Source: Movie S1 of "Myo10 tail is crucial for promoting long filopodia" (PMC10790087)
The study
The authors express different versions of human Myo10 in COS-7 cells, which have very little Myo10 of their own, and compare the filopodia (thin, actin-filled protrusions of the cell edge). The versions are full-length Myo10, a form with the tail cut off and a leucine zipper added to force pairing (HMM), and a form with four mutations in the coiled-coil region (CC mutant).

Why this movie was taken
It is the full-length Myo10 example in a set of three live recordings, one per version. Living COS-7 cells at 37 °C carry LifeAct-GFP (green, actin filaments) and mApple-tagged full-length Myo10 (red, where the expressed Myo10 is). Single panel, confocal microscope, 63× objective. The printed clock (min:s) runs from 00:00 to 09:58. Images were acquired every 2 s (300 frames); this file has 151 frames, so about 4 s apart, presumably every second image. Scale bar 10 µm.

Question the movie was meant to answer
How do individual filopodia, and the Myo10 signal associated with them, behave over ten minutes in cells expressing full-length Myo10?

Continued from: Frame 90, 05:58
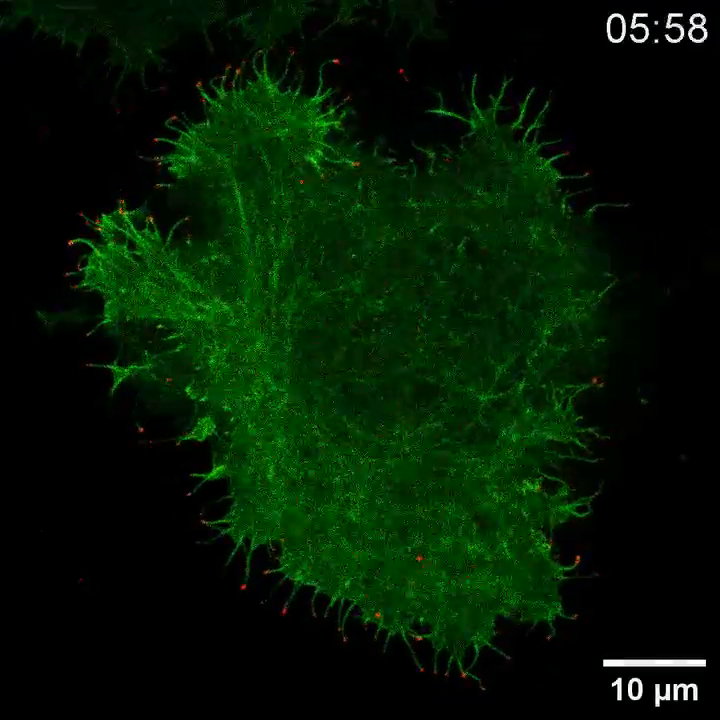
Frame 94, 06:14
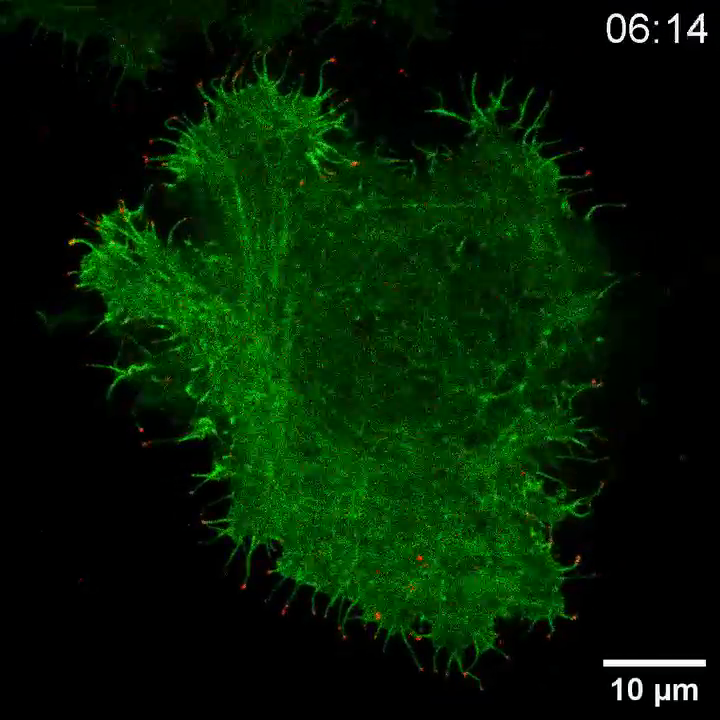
Filopodial tips on different parts of the cell are advancing independently while the edge holds. Near the upper right lobe, a filopodium that already carries Myo10 at its end shows a second Myo10 spot about 1.3 µm beyond it by 06:06. LifeAct then reaches the new spot as the old one fades, so the tip ends farther out. In other work, new elongation phases start as a separate Myo10 punctum leaves an existing tip (PMC11527427), which would fit, although a dim distal segment entering focus would look the same. On the left flank of the upper left lobe, Myo10-bearing tips also sit up to about 1 µm farther from the cell, where assembly probably outpaces retrograde flow.

The very thin process beside the lower left edge now shows a clearer LifeAct shaft ending in a compact Myo10 punctum, where earlier the motor was a faint streak. This fits motors gathering at the tip as the bundle thickens, but better focus could look similar.

The older left-edge sheet keeps slimming into a forked protrusion, further supporting veil withdrawal around bundles. The hook persists. Faint Myo10 spots near the bright lower-body punctum emerge as the whole image brightens, so recruitment cannot be inferred.

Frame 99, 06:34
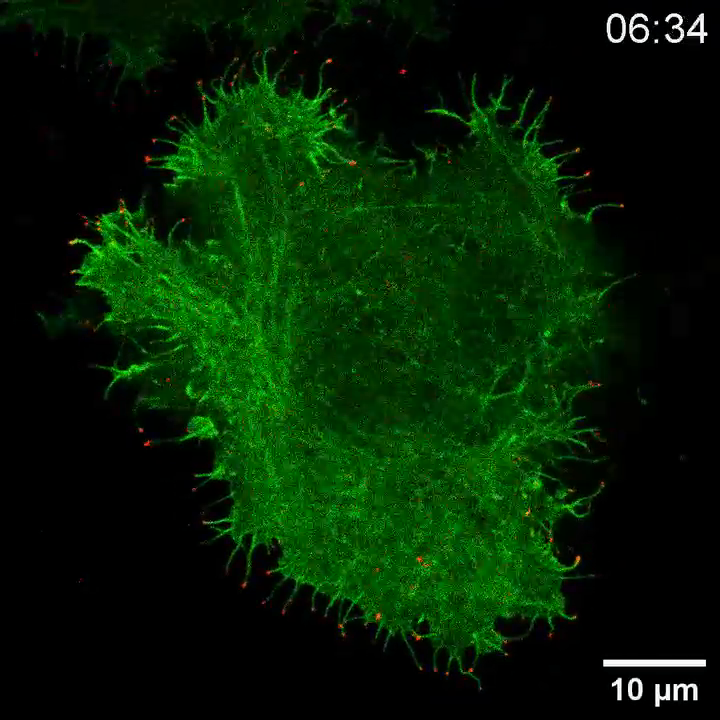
Actin around a single filopodium is spreading again while its thin shaft holds. Beside the lower left edge, the patch that had narrowed broadens into a rounded sheet, but the very thin process beyond it keeps its length and its Myo10 stays at the far end. Renewed Arp2/3-driven assembly could widen the base, and so could a ruffle tilting into the plane. Either way, the motor remains with the shaft tip rather than redistributing into the sheet. This also shows that the patch's earlier narrowing was not a one-way withdrawal.

The forked protrusion at the left edge holds its two prongs almost in place, within about 0.4 µm. The weak Myo10 at the end of its thin shaft dims from about 06:30, so this loss of signal comes without a clear retraction; dispersal or focus could explain it. At the right edge, the long curved filopodium shows Myo10 more clearly at its tip by 06:34, without obvious lengthening. Delivery or better focus could explain this.

The Y-shaped actin structure sharpens, and the faint companion beside the bright lower-body Myo10 punctum returns from about 06:26, consistent with structures passing in and out of focus.

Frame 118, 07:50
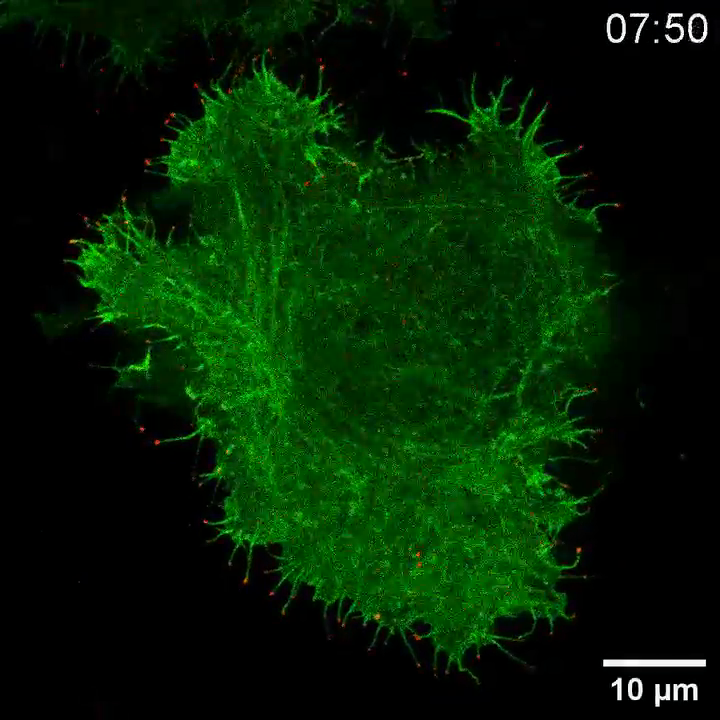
Actin at the left margin is reorganising from sheets back into bundles, and several filopodia shorten with Myo10 still on their tips, while the main cell edge holds. Beside the lower left edge, the rounded sheet collapses, leaving a well-defined shaft whose tip ends about 1 µm closer to the cell. Its Myo10 punctum retreats with it and stays compact. On the upper left lobe, the long-lived hook straightens, its Myo10 tip about 1 µm nearer its root, and in the gap between the left lobes an arched Myo10-tipped filopodium shortens by about 1.3 µm. Retrograde flow and basal disassembly probably outpaced tip assembly in each, without stripping the motor off.

Higher on the left edge, the forked protrusion loses its open fork by about 07:14. Its actin condenses into a compact patch that later projects sideways until it meets a Myo10 punctum already sitting at a neighbouring filopodium's tip, so new recruitment need not be involved. Bundles may be zipping together, or a ruffle may be turning through the plane.

Below the cell, a slender shaft about 5 µm long is now visible without obvious Myo10, through growth or entry into focus. The paired lower-body Myo10 puncta now sit about 1 µm apart, so at least one is mobile, perhaps on a dorsal tip.

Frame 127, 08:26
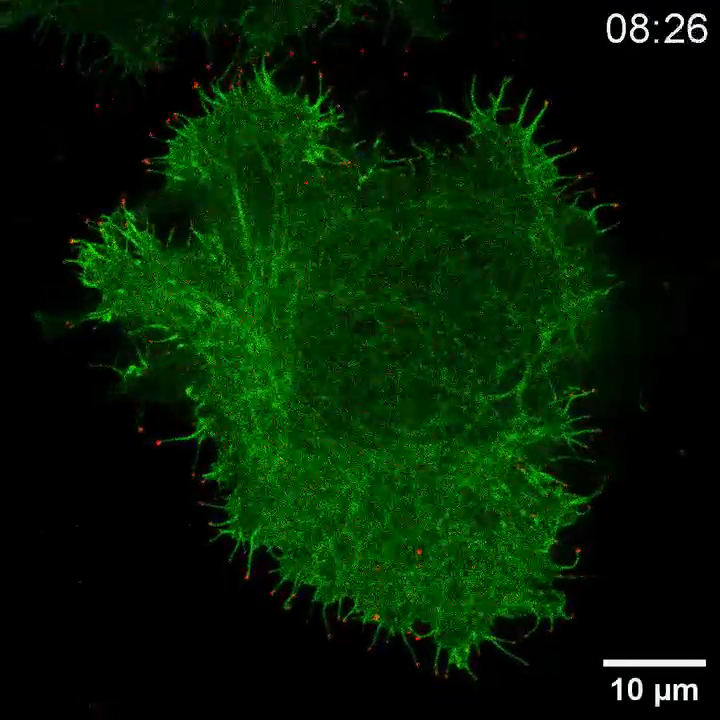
The filopodia keep adjusting individually, with Myo10 staying at tips that move in opposite directions. On the right side of the upper right lobe, two neighbouring Myo10-bearing tips end roughly 0.5-1 µm nearer the cell, while on the left flank of the upper left lobe one tip lies about 1 µm farther out. Because the cell edge holds, this probably reflects a separate balance of tip assembly and retrograde flow in each bundle, although tilting could contribute.

The compact actin patch at the left margin shrinks, mostly after about 08:02, leaving a small star-shaped remnant with its thin shaft still pointing outward. Loss of branched actin around a more stable bundle would fit, as would a ruffle leaving the plane. Below it, the shaft that had retracted now holds its length and its bright Myo10 cap, so its retraction has paused.

Of the paired lower-body puncta, the lower fades from about 08:14 and is nearly gone, while the brighter one barely moves. Dispersal or a dorsal tip leaving focus could explain this.

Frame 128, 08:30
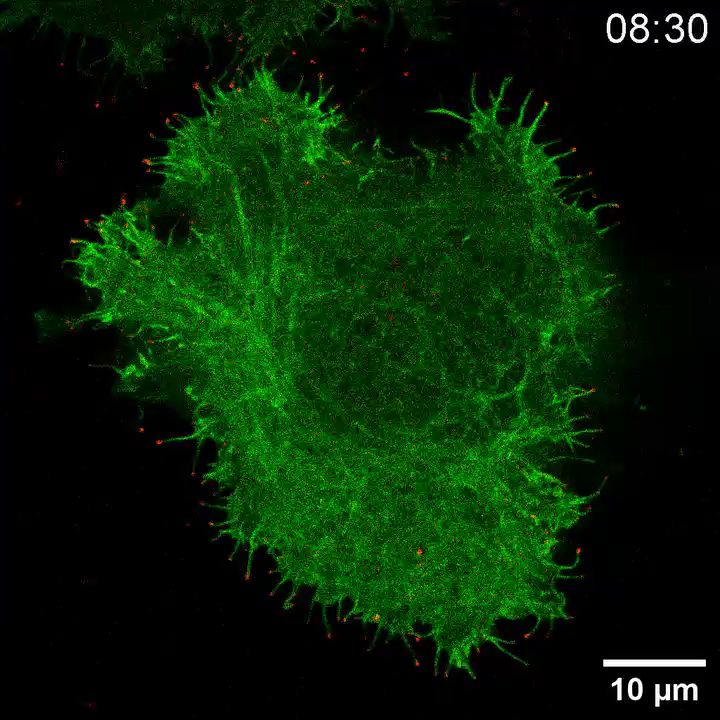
Over these four seconds the filopodia hold their arrangement: roots, shaft lengths and most Myo10-bearing tips stay in place, including the bright cap on the lower left shaft whose retraction had paused. The star-shaped actin remnant at the left margin also persists with its thin shaft. Little change is expected, since retrograde flow at rates typical of other cells would move a bundle less than 0.1 µm in this time.

LifeAct brightens and sharpens across the whole cell, so this is probably image compression refreshing rather than new actin assembly. The Y-shaped structure, including its arm toward the cell centre, becomes clear again, so it has lasted through its fainter spells. Myo10 likewise reappears at the end of the long curved filopodium on the right edge and on a short one at the lower right, but recruitment cannot be inferred from so brief and general a change.

The bright lower-body punctum stays put. Its companion remains barely detectable despite the sharper image, so its fading was probably real dispersal or loss of focus.

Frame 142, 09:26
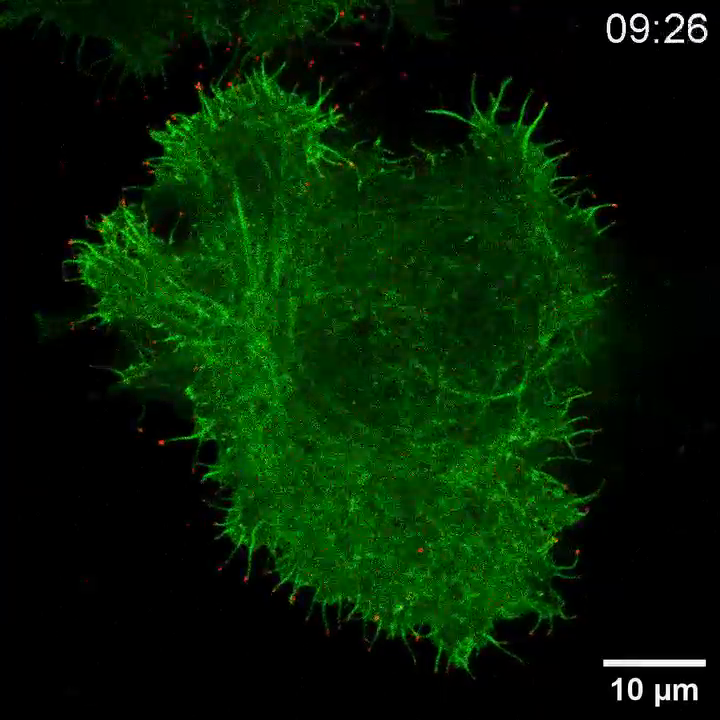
Filopodia are still being built and withdrawn side by side, and one that had been shortening now reaches out again. In the gap between the left lobes, the filopodium that had shortened by 07:50 already shows a thin shaft at 08:30, with a Myo10 punctum about 1 µm beyond its visible end. The shaft becomes distinct up to that punctum by 09:26, giving a Myo10-tipped filopodium about 3 µm long. In other work established filopodia elongate again from a Myo10 punctum at the tip (PMC11527427), which would fit, but a dim distal shaft or one swinging into the plane would look the same.

Elsewhere, a Myo10-bearing tip on the lower left edge sits about 1.5 µm farther out after swinging, while two on the right side of the upper right lobe lie up to about 1 µm closer to the cell, continuing their retraction. The bright-capped lower left shaft still holds.

Over the cell body, a bright Myo10 cluster appears at 09:14 and shifts about 0.8 µm toward the dense actin band beside the left lobes within 8 seconds, then fades. It may travel on cortical actin or ride a dorsal tip.

At the left margin, the actin remnant slims further while its thin shaft persists, supporting loss of the surrounding veil. The Y-shaped structure's central arm is now longer, as its bundle extends or comes into focus.

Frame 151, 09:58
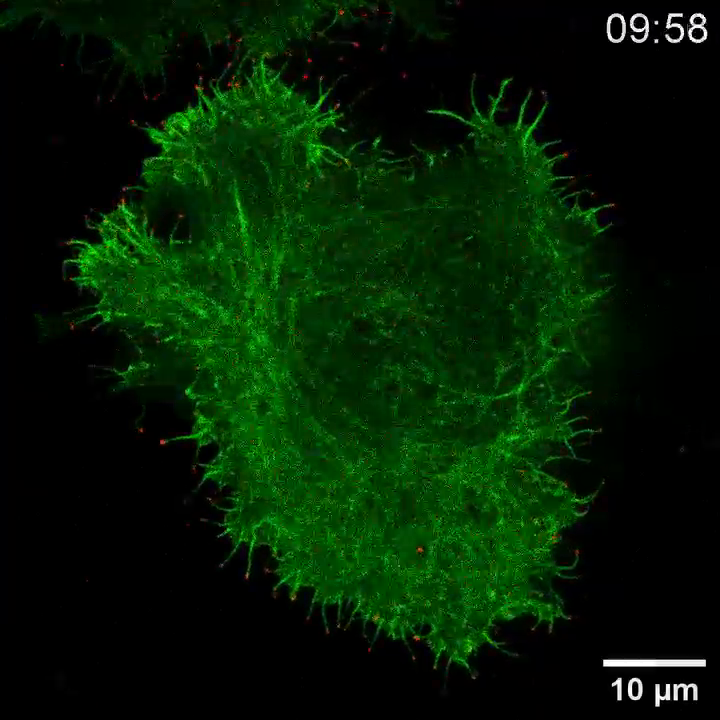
The upper left lobe is reworking its flank facing the left lobe. Actin there becomes more folded and sheet-like, and by about 09:50 a Myo10 punctum sits roughly 2 µm beyond the dense actin, holding position afterward. Its connecting shaft is barely resolved, so this is probably a thin filopodium that extended or swung into focus. The gap between the two left lobes darkens and widens, probably as a thin sheet withdraws or leaves the plane. The re-extended Myo10-tipped filopodium within it keeps its length, so a bundle again outlasts the neighbouring veil.

Over the cell body, a Myo10 cluster at 09:30 lies about 2.6 µm beyond where one faded after 09:22, in the direction that one was heading, and by 09:42 it is another 1 µm along, at the dense actin band. If these are one cluster, it averages about 0.16 µm per second, which would suit motors moving on cortical actin or on a carrier better than a fixed tip crossing focus. A separate spot nearer the upper cell body shows only at 09:42 to 09:46.

The bright-capped lower left shaft and the main lower-body punctum hold. Over the ten minutes, Myo10 mostly stays at tips through extension, retraction and bending, while the cell edge changes only locally.

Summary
Filopodia are bundles of parallel actin filaments, lengthened at the tip and drawn back by retrograde flow. In other work, Myo10 walks toward the barbed ends at the tip. Here, Myo10 already sits mainly as compact puncta at filopodial tips at 00:00, and this pattern lasts to 09:58. Filopodia bend, extend and retract one by one, with no coordinated change in the cell edge. By 02:06, two filopodia sharing one Myo10 cluster separate, each with its own punctum, and another bends into a hook. At 05:10-05:22 a lower left filopodium extends about 1 µm with Myo10 at its end. Higher on the left side, a thin process appears by 05:58, gains a sheet at its base by 06:34, then loses it and retracts about 1 µm by 07:50, keeping its Myo10 cap to the end. The hook straightens and shortens over the same minute. Between the left lobes, a Myo10-tipped filopodium shortens by 07:50 and reaches out again by 09:26. Each bundle probably sets its own balance of tip assembly and retrograde flow. The actin loss at 04:54 was a recording fault, and stillness from about 00:28 to 01:26 is compression.

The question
The movie answers this partly. Individual filopodia last from minutes to much of the recording, while moving by about 1 µm or more, and most visible Myo10 stays compact at their tips. It moves outward during extension (05:10-05:22) and cellward during retraction (03:10, 06:34-07:50), so a Myo10 cluster does not by itself mean growth. Swinging and bending shafts also keep it (02:06). Some puncta fade or vanish, but one confocal plane cannot separate dispersal from loss of focus. Single-motor walking, exchange and retention are not resolved. The companion recordings show sparser filopodia with the tail-less HMM and very few with the coiled-coil mutant, but one main cell each cannot say what the tail or coiled coil causes.

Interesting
Actin bundles outlast neighbouring sheets, and Myo10 stays at the shaft tip (lower left, 06:34-09:58). Sheets may be Arp2/3-built and turn over faster. Moderately sure, since ruffles can leave focus. Test: image in three dimensions with an Arp2/3 marker, with and without CK-666.

Stout protrusions on the upper right lobe persist from 00:00 to 09:58, several without obvious Myo10. Persistence may not need a large tip cluster, or these may be retraction fibres. Moderately sure, since bright LifeAct can hide weak Myo10 and the shafts may be replaced. Test: measure Myo10 intensity against lifetime, and stain fascin, VASP and adhesions.

Myo10 clusters over the cell body move at two speeds. The main lower-body punctum drifts steadily toward the cell centre, about 2.5 µm in ten minutes, as if carried by dorsal actin flow or an internal compartment. Others move about 0.1-0.2 µm per second before fading (03:38-03:50, 09:14-09:42), slower than single dimers on actin bundles in vitro, about 0.66 µm per second (PMC5025751). Confident of the slow drift, less of the fast tracks, which have gaps. Test: fast z-stacks with actin speckles and endosome markers.

